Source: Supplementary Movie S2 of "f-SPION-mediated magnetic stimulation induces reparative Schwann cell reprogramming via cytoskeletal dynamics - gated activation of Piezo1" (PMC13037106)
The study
The authors load cultured rat Schwann cells (RSC96 line) with iron oxide nanoparticles coated with phalloidin to target actin (f-SPIONs), pull on them with a gradient magnetic field (GMF) from an electromagnet, and test how the cells respond to the force.

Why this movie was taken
It is a long live recording of the combined treatment (f-SPIONs+GMF), made to look at the condition and shape of cells under stimulation. Green is an F-actin tracer, over a greyscale image of the cells. There is one panel and no control. The field was pulsed, 15 min on and 15 min off. The large arrow by the electromagnet drawing presumably gives the field direction. White circles and short arrows were added by the authors to mark cells or cell parts. The lines crossing the field are not identified. Frames are 6.1 min apart for 18 h (clock h:min:s). Scale bar 100 µm.

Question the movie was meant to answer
How do the cells look and behave during 18 h of pulsed magnetic force, and does anything they do relate to the field direction?

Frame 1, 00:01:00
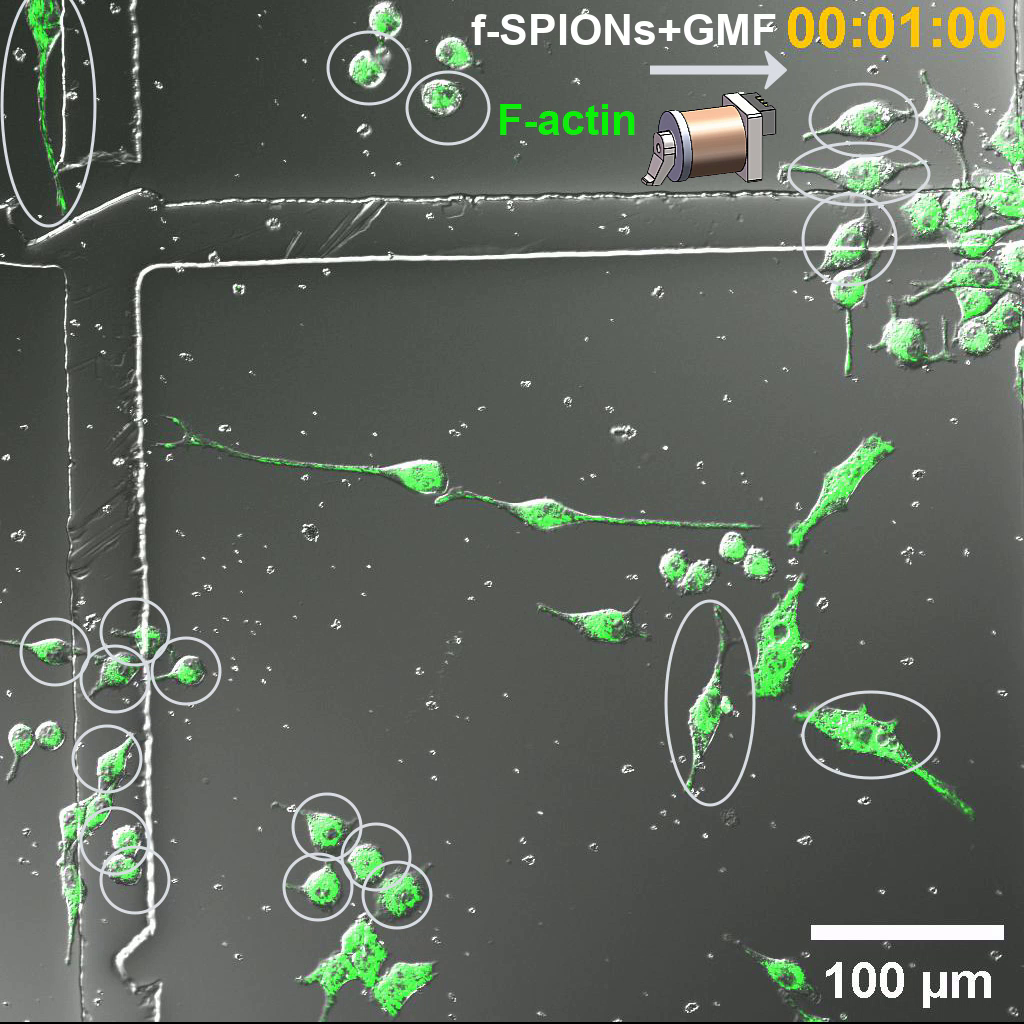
These are RSC96 Schwann cells, migratory glia that normally elongate and crawl by polymerising actin at the leading edge, gripping the substrate through integrin adhesions and contracting with myosin II. In nerve, this machinery lets Schwann cells extend along axons and bridge injuries. Here, phalloidin-coated particles are meant to tie actin filaments to an outside pull, so the experiment asks whether 18 h of pulsed force alters cell shape, movement or survival, and whether responses follow the field. Phalloidin itself stabilises filaments, so particle loading could change actin turnover even without force.

One minute in, the cells' shapes predate any substantial stimulation. Several are bipolar, with actin-tracer-positive processes reaching roughly 100 µm; others are broad and flattened, and many are compact and rounded, perhaps poorly spread, near division or stressed. The tracer fills cell bodies in a patchy pattern, dimmer over some nuclei, without resolvable stress fibres, so it reports shape better than filament alignment.

Orientation is already mixed: the central pair lies nearly along the field arrow, while other cells are perpendicular or oblique. The cells in the left-hand strip lie between ridge-like lines that, if they are surface relief, could guide them independently of force. Later alignment must be judged against this starting state.

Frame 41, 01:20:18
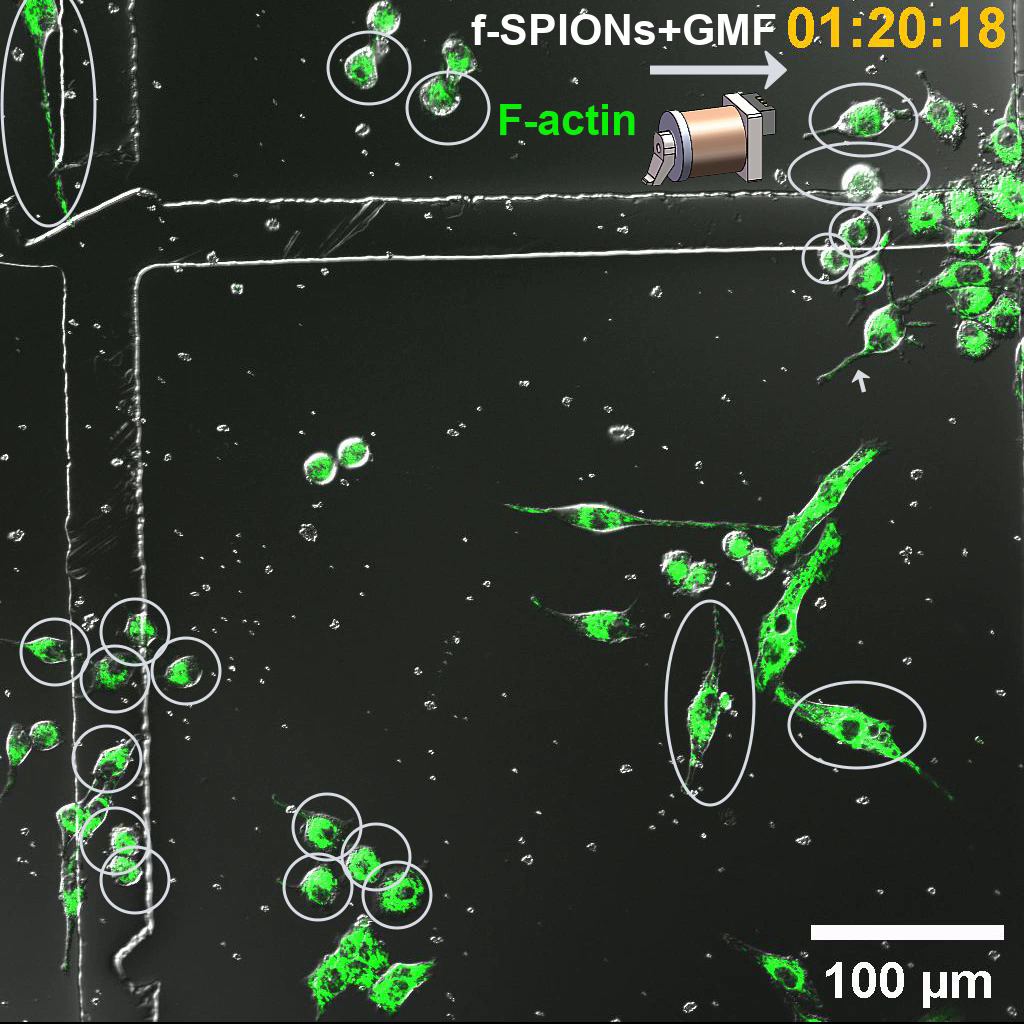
The cells are cycling and remodelling actin despite particle loading and the pulsed field. The left member of the central pair draws in its 100-µm process between about 13 and 37 min, rounds up, and by 56 min is cleaving; two round daughters now lie apart. A circled cell by the upper ridge follows the same course about 12 min later, and its bipolar neighbour has just rounded, probably entering mitosis. Rounding requires adhesion release and cortical actomyosin tension, and cleavage requires a contractile ring, so phalloidin has not blocked either in these cells.

Migration and protrusion continue too. The remaining central cell moves its body with the field arrow, but along a process it already had, which now contacts the oblique cell. The arrow-marked cell extends a new process largely against the arrow, and the broad cell lengthens across it. Many circled cells barely move. No common field response is visible. The central round clusters stay round throughout, so they are probably not in mitosis.

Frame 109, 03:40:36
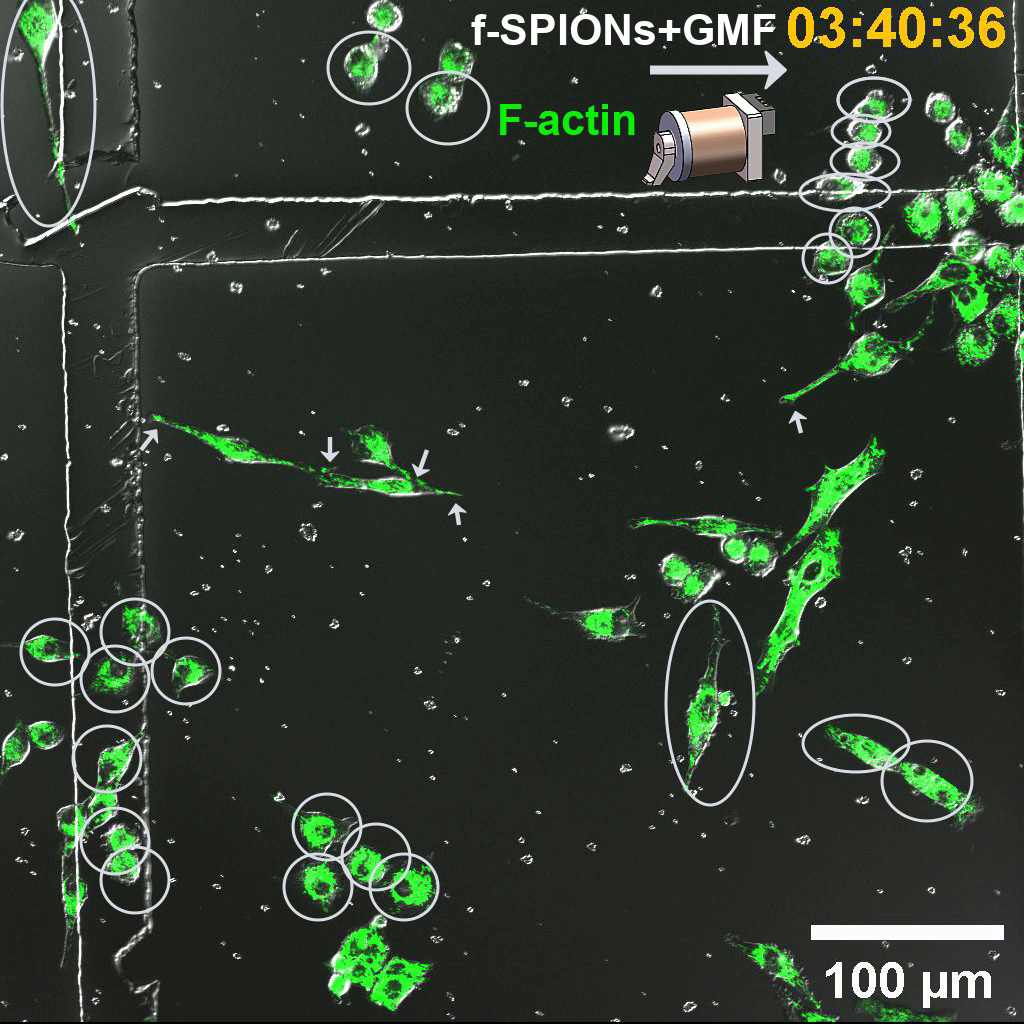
The cells are dividing and then rebuilding polarity, but their daughters keep the mother's axis only in some cases. The remaining central cell rounds by about 1:45 and is two cells by 2:09; the oblique circled cell rounds by 2:09, cleaves by 2:27 and gives two end-to-end daughters along its old axis. By the upper ridge, two circled cells do the opposite: both lay along the field arrow with a process at each side, yet each divides across it, one by 1:32 and the other by 2:27, leaving a column of four. In other cells, retraction fibres carry a memory of interphase shape into mitosis (PMC7614879). Here that memory was probably overridden, perhaps by close neighbours or the ridge. An uncircled neighbour has also divided.

Migration does not follow the arrow. One new central daughter crawls against it, covering roughly 50 µm in 25 min, to meet the earlier pair, while its sister stays above the round pair. In the earlier pair, one daughter elongates to the left-hand ridge and its sister stays compact much longer. Because the central mother already lay near the arrow, inherited polarity could explain these daughters' alignment. Many circled cells still hardly move.

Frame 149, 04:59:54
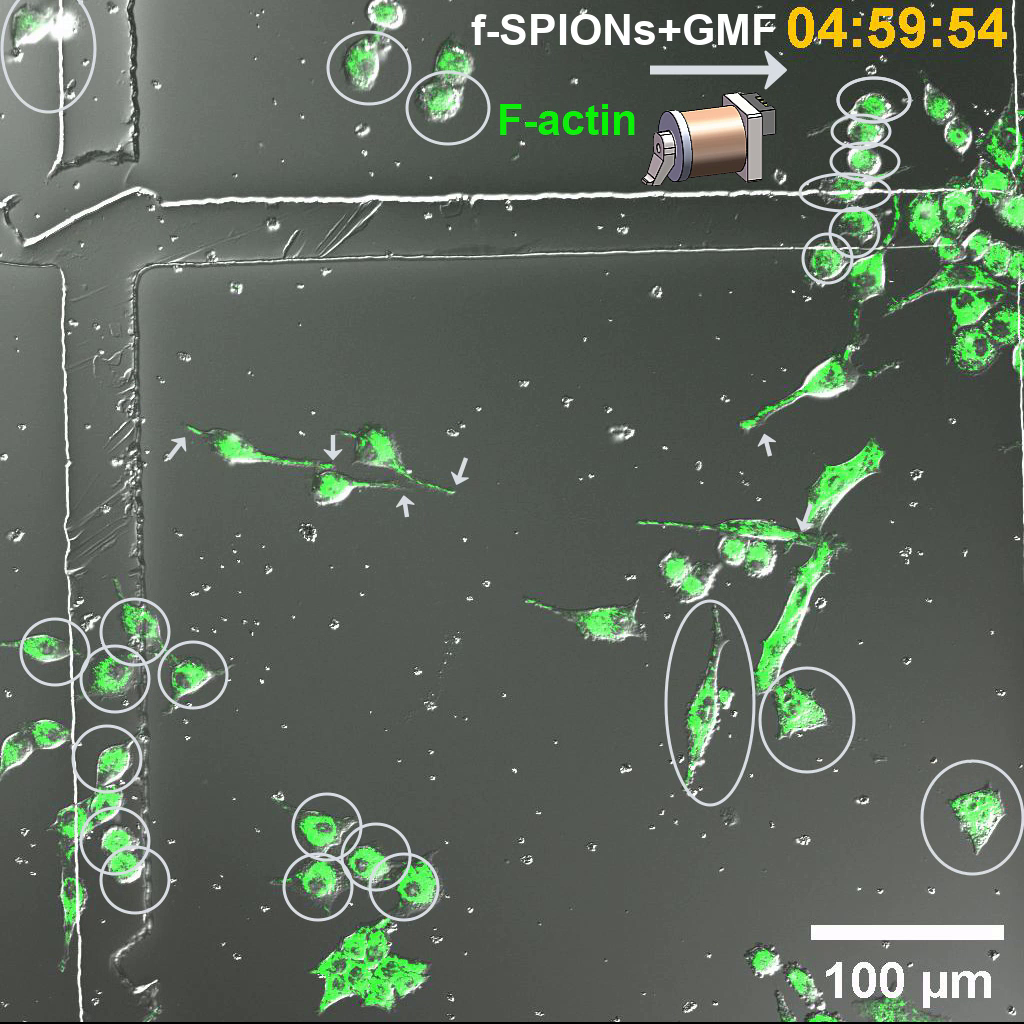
The two end-to-end daughters finish separating by crawling apart in opposite directions, each about 30 µm by 4:35, one partly with the field arrow and the other against it. They still touch at 3:52, draw out tapered tails by 4:17, then retract them and become broad, multipolar cells. Traction at opposite fronts probably breaks their last connection and lets myosin pull in the rears. Their inherited axis was therefore transient, so even the daughters that began along their mother's axis do not hold it for long.

Other movements are equally mixed. The arrow-marked cell below the upper ridge advances about 25 µm against the field with its process leading. The cell above the round pair moves with it and extends a process to the broad cells. Among the central cells, one body shifts against the arrow, and the process reaching the left-hand ridge shortens after 4:47.

The long cell in the upper corner withdraws its process and rounds by 4:17, and by 4:47 it is two refractile bodies side by side. Half an hour from rounding to cleavage fits mitosis rather than detachment.

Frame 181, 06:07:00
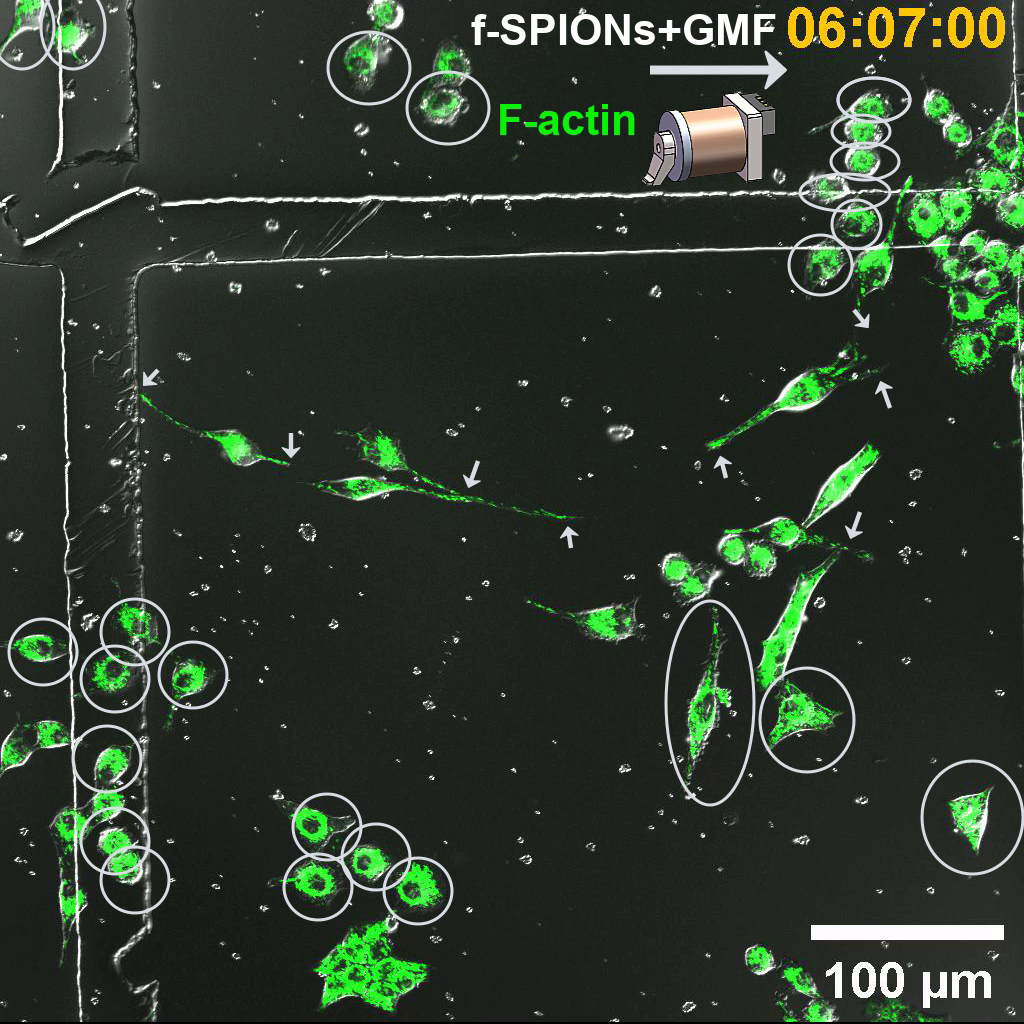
The bipolar cells are lengthening one process while withdrawing the other, as expected when protrusion at one pole and contraction at the rear set direction. Among the central three, the left cell regrows its outer process about 30 µm to the left-hand ridge by 5:30, against the field arrow, while its inner process shortens. Its lower neighbour extends with the arrow by about 60 µm, mostly by 5:54, and its body follows about 13 µm. These opposite extensions, along an existing axis and away from each other, probably owe more to inherited polarity and contact repulsion than to a shared pull, though an effect on axis isn't excluded.

The cell above the round pair withdraws nearly 50 µm of rear process between 5:30 and 5:54 and shifts with the arrow. The cell below the upper ridge keeps advancing against it, trailing branched tails.

The two upper-corner daughters stay side by side, lose their refractile rims and put out short processes by 6:07, so both respread within about 80 min of cleavage. Most circled cells remain in place. The greyscale background darkens, so the more vivid tracer doesn't by itself show actin gain.

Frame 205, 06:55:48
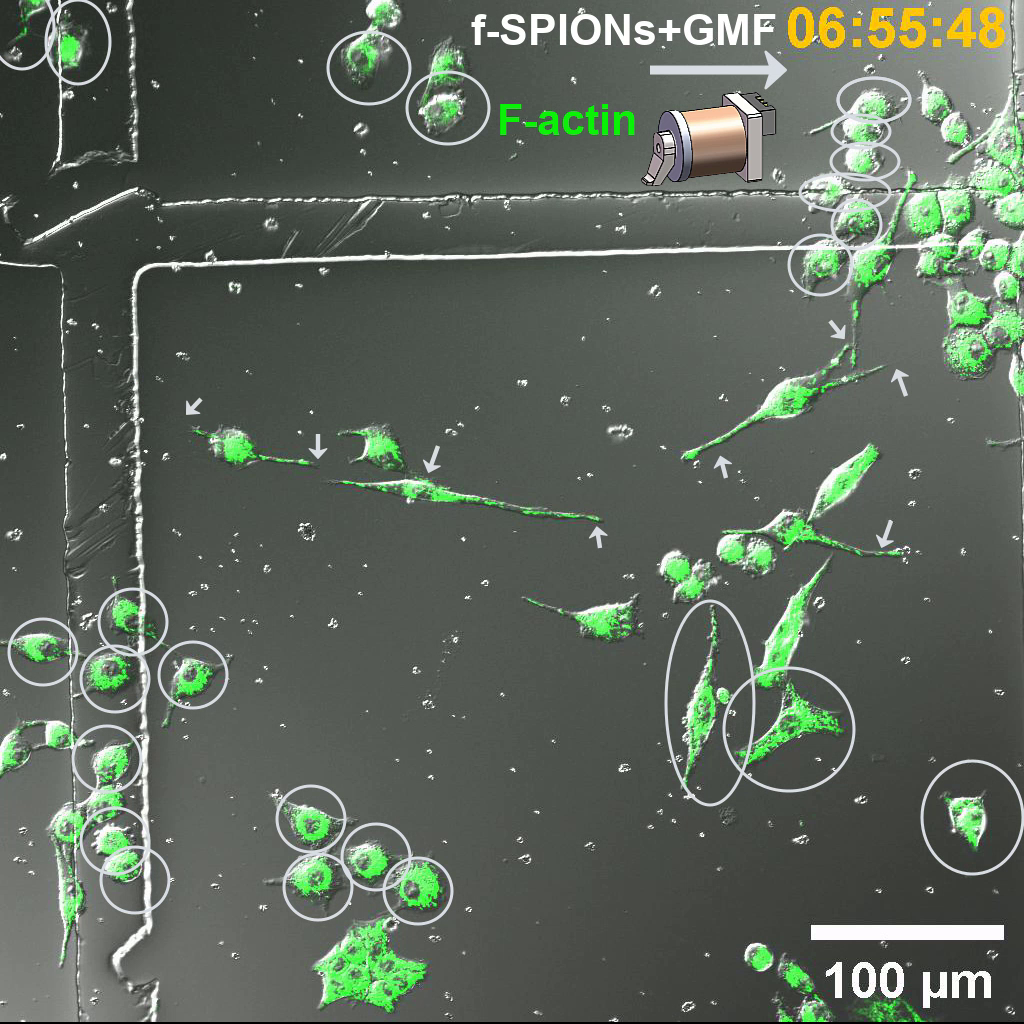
The central cells are repolarising in different ways, and one is sliding its body into a process it built earlier. The lower central cell carries its body about 25 µm with the field arrow while its front gains only about 15 µm and its rear stays thin and extended. In other Schwann cells the extended front pulls the soma forward through myosin II (PMC3522601), and that probably happens here, so the move mostly completes the axis set before 6:07. Its upper neighbour withdraws the opposite process and becomes compact. The left cell drops its contact with the left-hand ridge after 6:43, losing about 30 µm in 12 min. That speed suggests adhesion release and recoil.

Elsewhere, the upper-ridge cell sends a process across the arrow that meets the tail of the cell below by about 6:19. Contact holds without rapid repulsion, while that lower cell's front still gains about 13 µm against the arrow. The cell above the round pair extends with it. The triangular circled cell spreads a lobe against it, while the isolated circled cell at far right contracts. These two are the sisters of the oblique division, so one birth has given one spreading and one shrinking cell. No shared field direction emerges.

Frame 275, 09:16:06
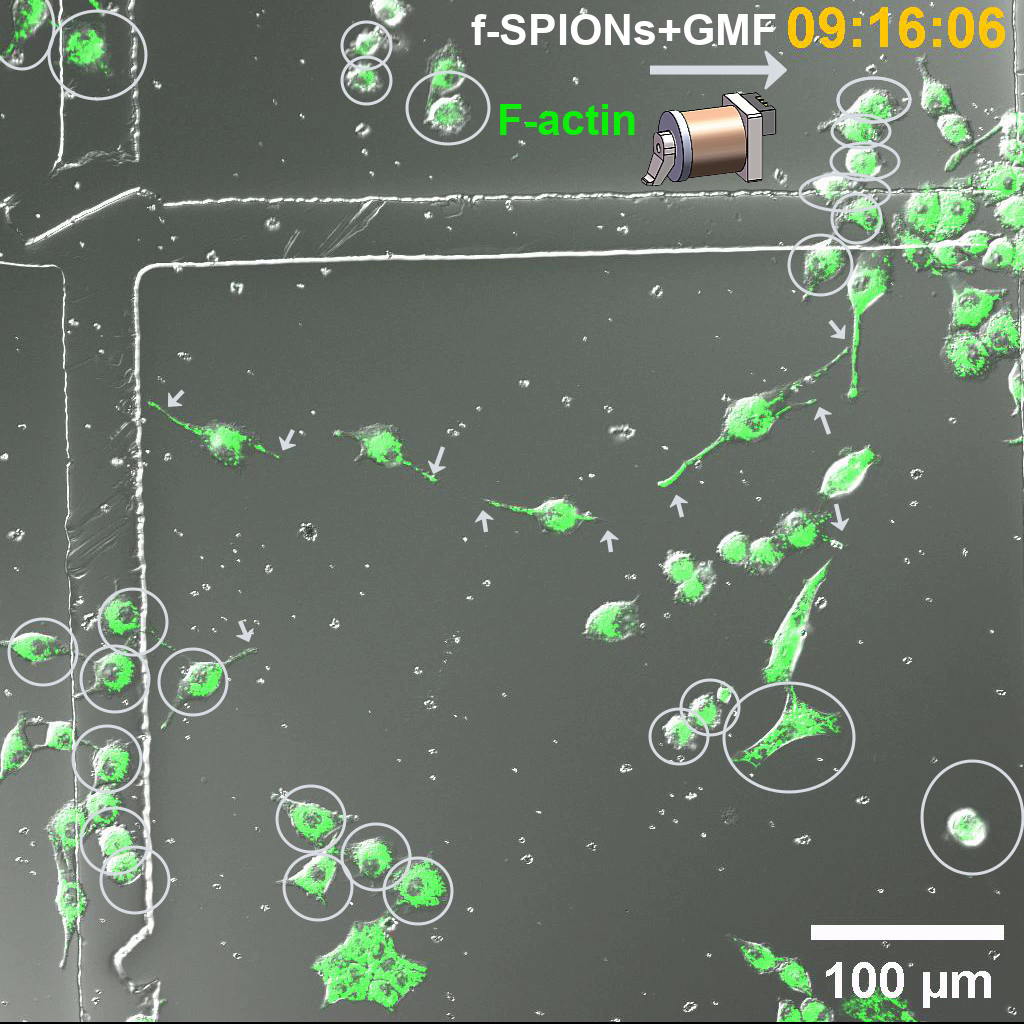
The cells are still proliferating: the tall circled cell, which lay across the field arrow, shortens by 8:02, rounds by 8:27, cleaves by 8:51 and is two daughters by 9:16. The circled cell near the upper edge divides too, but its daughters lie across the arrow, while the first pair is oblique, so there is no shared division axis. The isolated circled cell is now round and refractile, and the cell above the round pair has rounded, leaving actin-positive beads where its process lay. Both were born around 2:09–2:27, so a second mitosis only seven hours later is unlikely. Loss of adhesion and contraction, perhaps from stress, fits better.

The lower central cell moves its body nearly 80 µm with the arrow, almost all by 8:45, while its front ends almost where it began and its rear retracts. This supports translocation into an existing process. By 8:57 it is extending a new process back against the arrow. Its upper neighbour extends with the arrow, but the left cell regrows toward the ridge against it. The cell below the upper ridge carries its body about 20 µm against it, still tethered by thinning tails, so polarity remains cell-specific.

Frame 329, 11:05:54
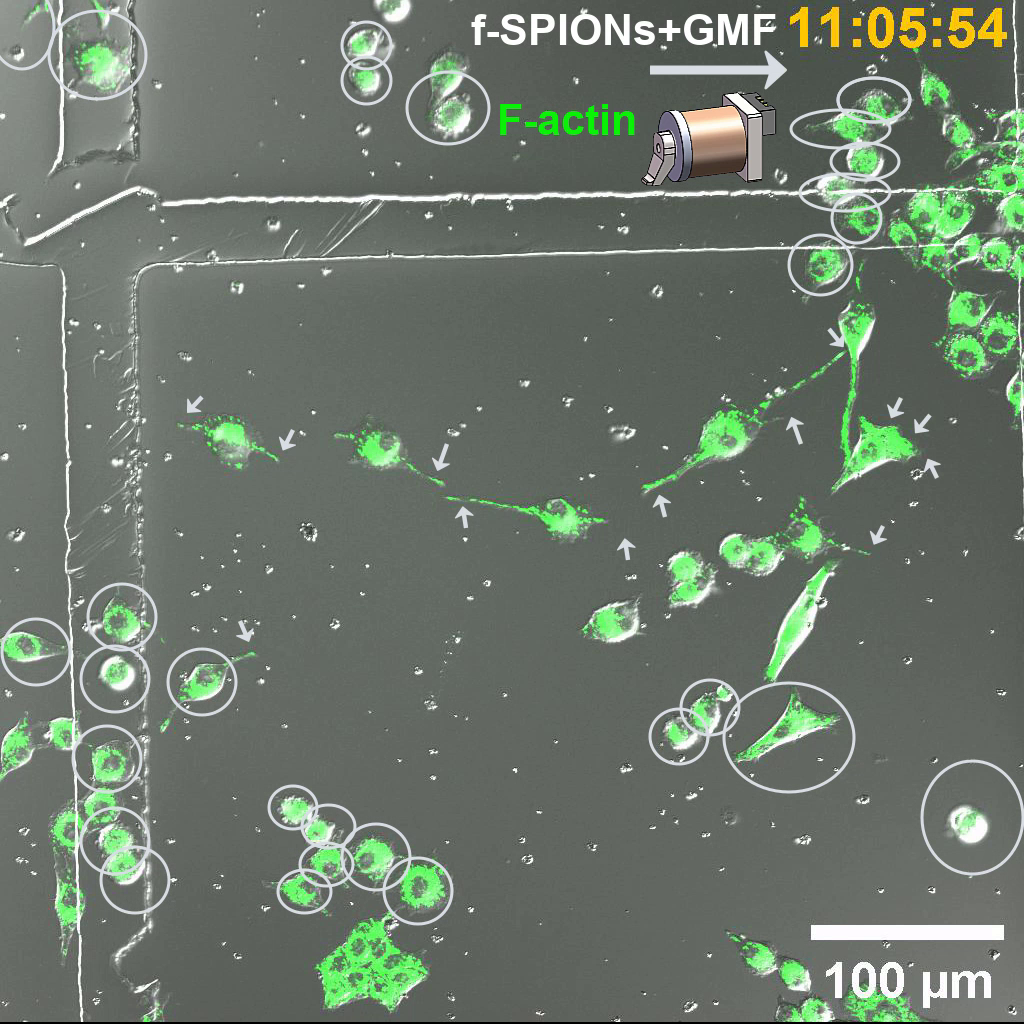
The cells are still switching between division and exploration. In the lower circled group, one cell rounds by 9:34 and has split by 9:52; its neighbour rounds by 10:47 and is two cells by 11:05. Their division axes are roughly perpendicular, so the field sets no shared axis here.

The upper-ridge cell extends its process about 45 µm across the field arrow and moves its body about 20 µm along it. As its tip reaches the compact cell below, that cell spreads broad lobes, partly with the arrow but also away from the contact. Probably Rac-driven protrusion is favoured at the free edge, so contact and field are confounded.

The lower central cell's body now stays put, but its process extends against the arrow, meets its neighbour's process near 9:52, withdraws, then regrows by 11:05, as if probing.

The cell above the round pair respreads without dividing, so it had only contracted, as its recent birth suggested. The isolated cell stays round for nearly two hours without cleaving. Together with its age, about eight and a half hours since its own birth, that makes stress or detachment more likely than mitosis, though arrest isn't excluded.

